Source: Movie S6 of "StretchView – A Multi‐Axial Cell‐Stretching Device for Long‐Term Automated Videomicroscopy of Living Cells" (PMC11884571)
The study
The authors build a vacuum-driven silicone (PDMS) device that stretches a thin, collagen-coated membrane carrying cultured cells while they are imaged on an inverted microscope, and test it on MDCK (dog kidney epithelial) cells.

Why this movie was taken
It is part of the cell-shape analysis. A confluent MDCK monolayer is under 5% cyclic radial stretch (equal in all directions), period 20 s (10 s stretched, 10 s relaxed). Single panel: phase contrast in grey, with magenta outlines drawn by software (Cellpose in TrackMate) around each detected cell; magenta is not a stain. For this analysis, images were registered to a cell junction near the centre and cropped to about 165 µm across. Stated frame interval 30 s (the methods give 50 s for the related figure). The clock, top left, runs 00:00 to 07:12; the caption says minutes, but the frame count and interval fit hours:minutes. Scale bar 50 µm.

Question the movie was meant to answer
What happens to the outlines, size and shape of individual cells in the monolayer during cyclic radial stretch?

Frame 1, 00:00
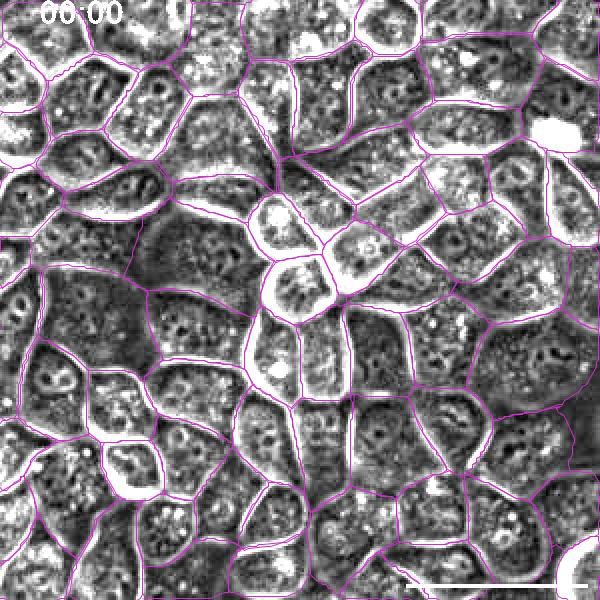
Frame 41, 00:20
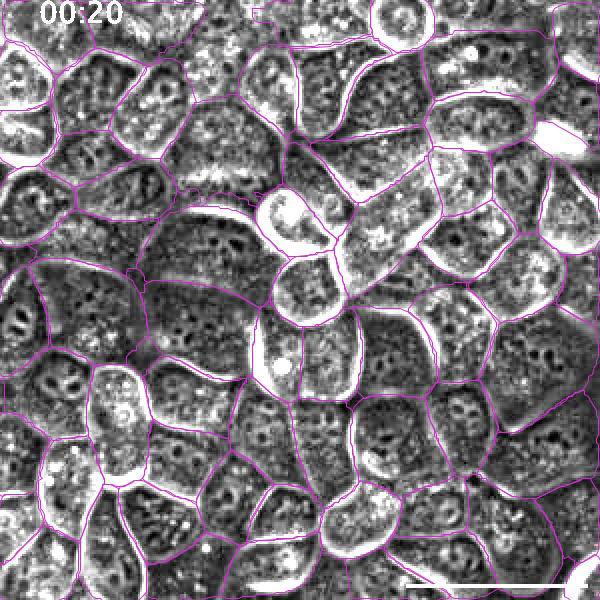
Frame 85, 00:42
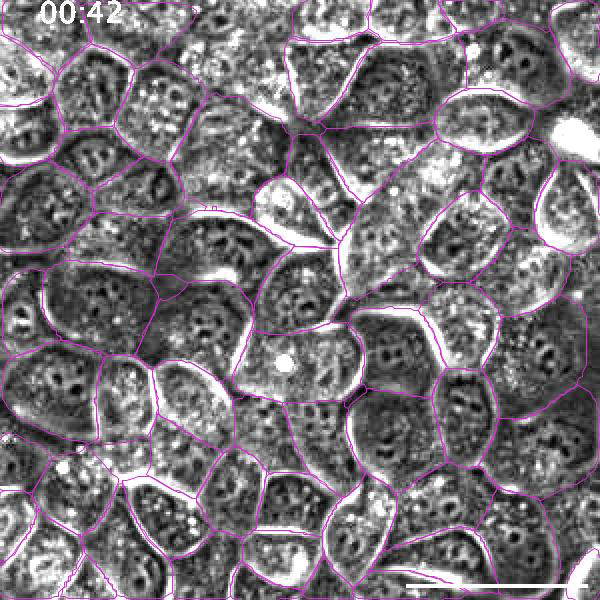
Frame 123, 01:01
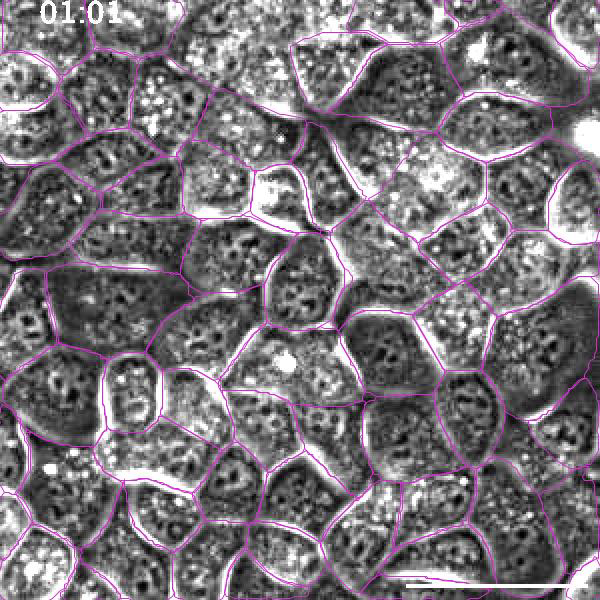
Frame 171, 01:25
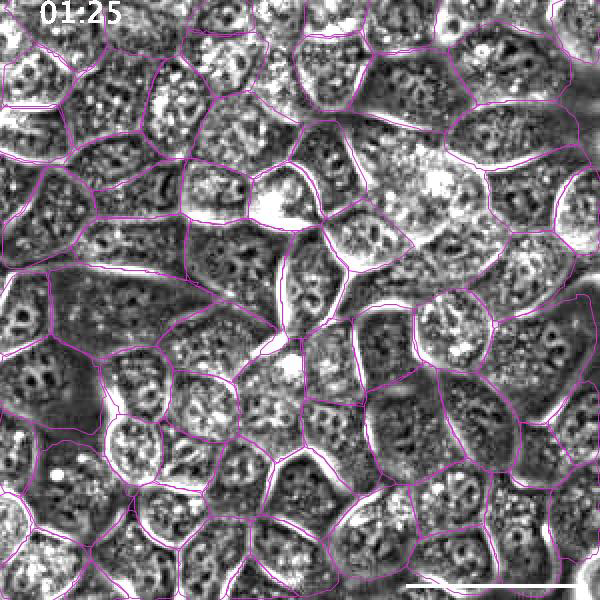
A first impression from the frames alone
Two particles keep a fixed offset while cells move past them, so they may mark the membrane. The granule and the ring each drift slowly by about 10 µm in the same direction, and their separation stays constant within about 1 µm where both are clear. Cell borders pass over or beside the granule, which appears in different outlines over time. Inference: both are probably fixed to the membrane or collagen rather than carried by a cell, which revises the notes' idea that the granule lies on top of the layer. They would then be built-in markers separating cell migration from substrate motion, and the cells near the registration junction would be moving slowly relative to the membrane.

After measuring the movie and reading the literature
Specks fixed to the membrane reveal image drift
In one recording, three specks keep fixed spacings for many hours while cells and cell borders slide past them, so they most probably mark the stretched rubber membrane and show that the picture drifted about 11 micrometres relative to it.

Limits first: there are no focal sections, no independent recording confirms the result, and the image of Figure S4 and the sixth movie file were not opened.

The question was whether two small objects, a bright granule and a ring, belong to the cells or to the rubber membrane beneath them.

They do not travel with the cells. In the 165 of 433 frames where both are clear, the vector between them is constant to about 0.2 µm (SD) while both drift about 11 µm to the right. Coverage is poor in the middle and at the end. In frames 645-693 a cell border sweeps right across the granule and leaves it in the neighbouring cell. Around both particles the cell texture moves two to three times further along its path, with almost no step-by-step correlation. A median over time in the particles' frame leaves the granule, the ring and a third ring sharp; zero and opposite shifts do not. The third ring follows within about 0.25 µm.

They are not dust in the microscope. The crop can be found in full-field Movie S2 of the same recording, whose frames alternate between stretched and relaxed. Seven of seven hand-picked specks, including granule and ring, move with the stretch. They share the slow drift in 34 of 35 and 32 of 35 time blocks; two of the failures are the granule itself late on. Global spot statistics did not show this. The simplest account is specks in or on the membrane or coating. That they lie below the cells is inferred.

The reader's last step, that cells at the registration junction creep over the membrane, is weaker. The crop stays at one S2 position within a pixel at ten of ten times, and average cell displacement in the crop follows the particles to about 2 µm until frame 649. Much of the drift is therefore probably image or device drift. But the cells then run 3-4 µm ahead, local windows differ by tens of micrometres, and S2 may have been aligned in some other way, so the cause of the drift remains untested.

A by-product: 20 of 20 matches to S2 fit 50 s per frame and about 12 h, as in the Methods, so the displayed clock runs short by a factor of 1.67.

The parts of the paper I read do not discuss the specks, though the granule is visible in Figure 7A. The paper uses bonded fluorescent tracers for strain, so this is a useful accidental control of a known kind, not new biology.

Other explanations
1. Carried by or inside one cell: against, border sweep (1 seen) and no co-motion in 2 of 2. <3%.
2. Dust on camera or optics: against, 7 of 7 specks shift with stretch state in S2. <2%.
3. Debris on the apical surface: expected to be dragged by the cells, but no focal data exclude it. About 6%.
4. The registration junction creeps over the membrane (reader's inference): against, crop fixed in S2 at 10 of 10 times and mean cell drift similar to the particles; for, the late 3-4 µm departure and possible prior alignment of S2. About 30% for a material contribution.
5. Tracking artefact: against, median control with zero and opposite shifts; for, selected frames and non-blind templates. <3%.

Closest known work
Opened: only the source, PMC11884571. Same: particles bonded to this kind of membrane mark its deformation. Different: deliberate fluorescent tracers, used for strain, not accidental phase-contrast specks used to reference cell motion in this movie. Left as new: only this instance. Search openings only, not opened: PMC13208784 and PMC13024678 (beads calibrate PDMS membrane strain), PMC11355451 (marker-free time-lapse drift alignment), PMC8655078 (fiducial-free super-resolution drift correction).

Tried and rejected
Centroid tracking (2-3 px scatter). Synthetic disc template. Global spot count and kurtosis in S2: did not support a field-wide common drift; kurtosis was highest at zero or opposite shift, and spot counts at zero and particle drift were similar. Only the hand-picked per-speck test was positive. S3/S4 tracking was crude: spots jumped by 10-15 px or wandered. The third ring was not measured separately in S2 because its window snapped to the first ring. Even frames of S6 could not be compared, since only odd ones are decoded.

